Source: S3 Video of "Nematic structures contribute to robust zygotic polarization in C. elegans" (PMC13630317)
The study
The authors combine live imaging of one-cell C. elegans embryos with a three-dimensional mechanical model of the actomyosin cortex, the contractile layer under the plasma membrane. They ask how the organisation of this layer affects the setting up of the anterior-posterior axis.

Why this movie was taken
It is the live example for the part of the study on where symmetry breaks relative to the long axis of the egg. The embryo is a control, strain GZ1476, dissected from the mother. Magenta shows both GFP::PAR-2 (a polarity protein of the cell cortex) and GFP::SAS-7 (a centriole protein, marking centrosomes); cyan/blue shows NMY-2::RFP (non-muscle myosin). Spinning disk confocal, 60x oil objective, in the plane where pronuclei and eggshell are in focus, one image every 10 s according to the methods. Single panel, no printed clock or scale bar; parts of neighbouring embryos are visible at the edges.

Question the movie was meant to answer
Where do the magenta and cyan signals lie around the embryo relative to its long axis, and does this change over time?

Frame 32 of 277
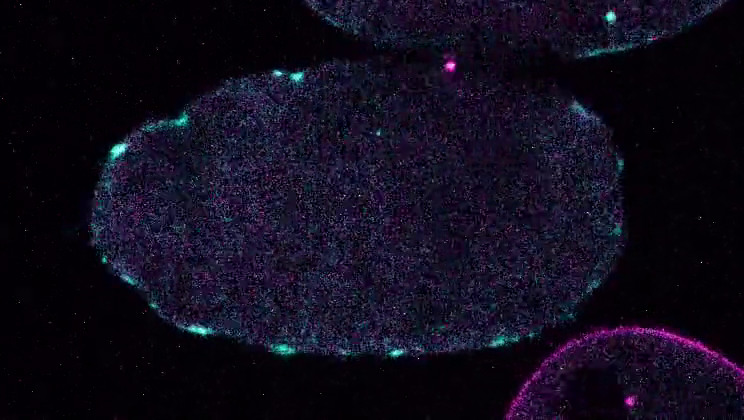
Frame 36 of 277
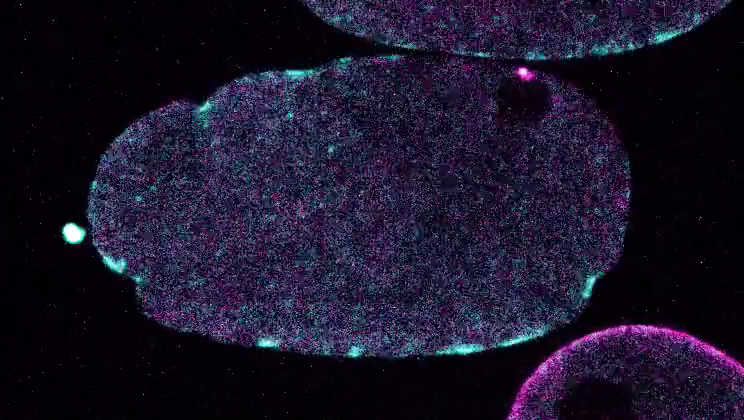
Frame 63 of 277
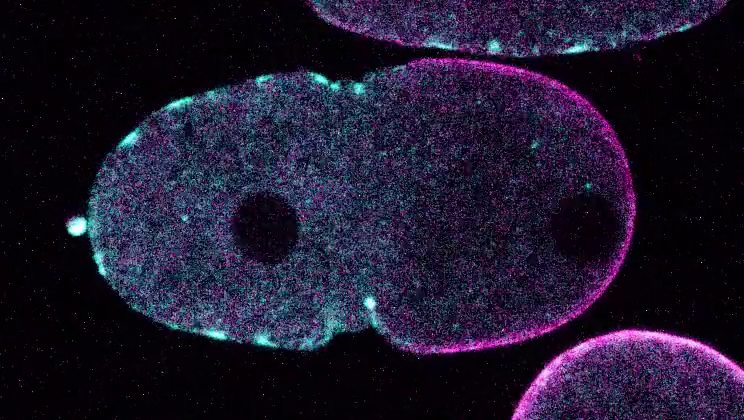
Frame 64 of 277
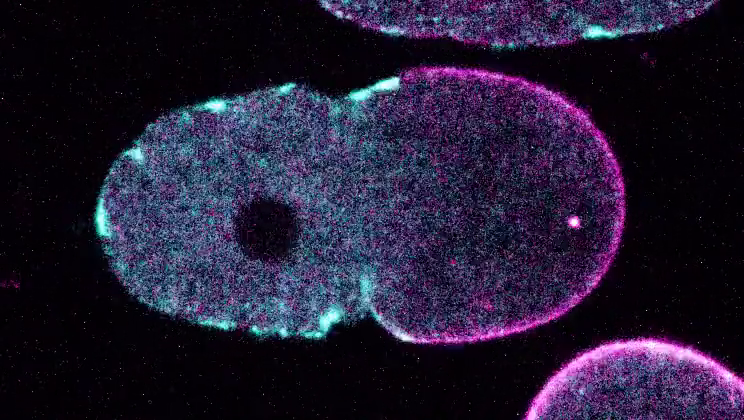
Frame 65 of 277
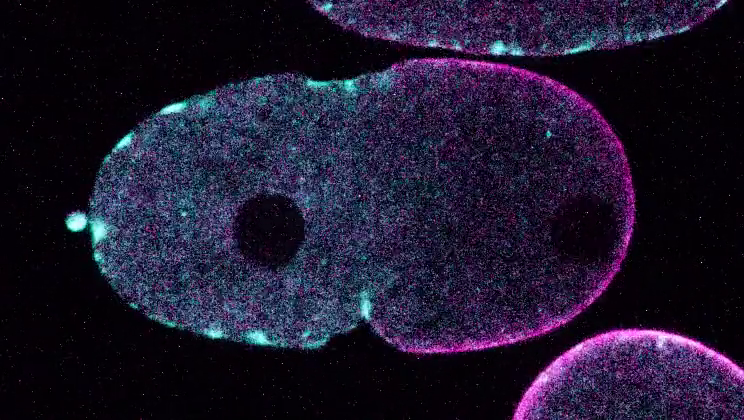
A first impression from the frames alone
Myosin clears beside a lateral centrosome, but PAR-2 is first detected only after the centrosome is almost at the pole. Frames: NMY-2 is missing beside the SAS-7 spot at about two-thirds of egg length (frame 32). The spot then slides to about 90% (frames 36-40), and the PAR-2 cap becomes clear only there (frames 40-48). Known: centrosomal Aurora A lowers contractility, and PAR-2 loads onto cleared membrane. Inference: axis convergence may be mostly finished in the actomyosin layer before a PAR-2 domain exists, so the mechanical axis, not a PAR-2 patch, would be what gets re-aligned. Signal is dim where the neighbour touches in frames 16-32, so a weak lateral PAR-2 patch could be hidden.

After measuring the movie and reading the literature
Myosin clears sideways before the PAR-2 cap appears
In the one worm egg filmed here (1 of 1), where polarity starts on the side, myosin clears and the centrosome travels roughly 40-70% of the way to the pole before PAR-2 can be detected; the myosin-then-PAR-2 order was already in print for another side-starting egg with the same markers.

The decisive tests cannot be run here: there is one lateral embryo (1 of 1), one optical plane, no PAR-2 depletion, and Fig 4 could not be opened. The claim is narrowed to the order of events in this embryo.

In most worm zygotes the sperm centrosome breaks symmetry at a pole. Here it does so on the upper flank, and the axis must then turn to the long axis. The first reader proposed that myosin clears beside the lateral centrosome well before PAR-2 appears, so convergence is mostly finished in the actomyosin layer first.

The order is real. Unrolled around the cortex, the flank carries myosin until frame 22, then loses it by frames 25-29, and the foci beside it stream round the near pole. The SAS-7 spot sits about 60 degrees from the pole until frame 32, then slides: 39 degrees at frame 36, 24 at 40, 2 at 53. PAR-2 on the free cap first rises above three standard deviations at frames 39-42, with an extrapolated onset at 36-38.5. The gap from clearing to detection is about 2.5-3 minutes.

Several measurements cut against the stronger reading. At the extrapolated onset the centrosome had covered only 37-55% of its path and the middle of the myosin-free zone about 40-45% at frame 36; at first detection 55-73% and 60-66%. The rest happens while PAR-2 loads. The neighbour touches the clearing site, and the codec smooths those frames. A patch below 22-31% of the final level there would be missed, and the magenta signal does creep up at frames 33-35. Local lags are not constant around the perimeter.

What causes the clearing, what moves the centrosome, and whether mechanics alone re-aligns the axis are untested. The authors' simulation converges without PAR chemistry, and they leave open whether mechanical domain establishment precedes biochemical polarization.

The order is already in print. Klinkert et al. 2019, with the same markers, show a control embryo breaking symmetry away from the pole by NMY-2 clearing, with the centrosome path, and cite that panel for flows preceding detectable PAR-2. Motegi and Seydoux review that repositioning tracks flows, is absent without them, and that the PAR domain often first forms off-axis.

Verdict: observation confirmed in 1 of 1 embryo, interpretation partly supported, finding essentially known. What remains is one number from one embryo: how far convergence had gone when PAR-2 became visible.

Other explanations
1) A weak lateral PAR-2 patch existed and was missed (about 30% as contributor). For: contact dimming, codec smoothing, limit 22-31% of plateau, and magenta creeping up at f33-35 in the contact zone. Against: free pole-side cortex next to the zone has no sustained 3 SD rise until f39-42; the contact zone shows PAR-2 at f66-80.

2) The myosin gap is a contact artefact (about 8%). For: its anterior edge sits at s 0.22-0.25 from f26 to f44, near the limit of the contact. Against: the same zone shows NMY-2 until f22; neighbouring foci stream away from f23-24; the gap then spreads over free cortex past the pole.

3) PAR-2 loading favours the pole, for example by curvature (about 20%). For: the cap at f42-44 is centred at s 0.02-0.04, poleward of the centrosome (0.05-0.06) and of the myosin-free midpoint (0.06-0.07), and the flank s 0.15-0.20 stays PAR-2-poor until about f53-57; Klinkert et al. model curvature-dependent binding. Against: that flank is the dimmed zone, which biases the PAR-2 midpoint poleward.

4) Channel crosstalk (minor): explains the magenta ratio of about 1.5 on myosin-rich cortex, not the later rise where cyan is absent.

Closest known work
Nearest: PMC6417861 (Klinkert 2019, opened; the source cites it for strain GZ1476). Fig 4-figure supplement 1C: a control RFP::NMY-2; GFP::PAR-2; GFP::SAS-7 embryo breaking symmetry away from the pole 'as evidenced by NMY-2 clearing, followed by correction of the PAR-2 domain to the posterior pole', centrosome trajectory marked; the text cites this panel for 'symmetry breaking as evidenced by cortical flows occurs before the posterior PAR-2 domain becomes detectable'. Same: markers, lateral geometry, order. Left as new: only how far centrosome and myosin-free zone had gone at PAR-2 onset, in one embryo. I read the caption and text, not the image, which may show this.

PMC3785961 (Motegi & Seydoux review, opened): repositioning correlates with cortical flows and does not occur in mlc-4(RNAi); says the pPAR domain often first forms off-axis and is repositioned later, which differs from a cap born near the pole.

PMC5117871 (Reymann 2016, opened): lateral flow reorients along the long axis; no PAR-2 timing in passages read.

PMC6584329 (Reich 2019, opened): flows relieve local exclusion so pPARs load; no lateral case in passages read.

PMC7521852 (Kimura 2020) was not available. Bhatnagar 2023 did not come up in the searches, so its content was not checked.

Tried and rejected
A global search for the brightest magenta spot failed before f36; a constrained track was used, weak at f22-25 and f27-28 and unreliable after f53.

The first myosin-free-zone measurement returned nothing at f32-42; my earlier midpoint of 0.08-0.10 at f40 was an estimate and is replaced by the measured 0.07.

The earlier detection limit of 15-20% was too optimistic for the contact zone: it is 22-31%. The earlier single onset (f40) depends on the mask: f39-42.

The per-position lag table ranged from -5 to +17 frames, so there is no constant local lag; several top-flank values are disturbed by the SAS-7 spot and the contact, so it is not used as support. The jump at f63-65 lies after the events. S1 and S6 cannot test PAR-2.

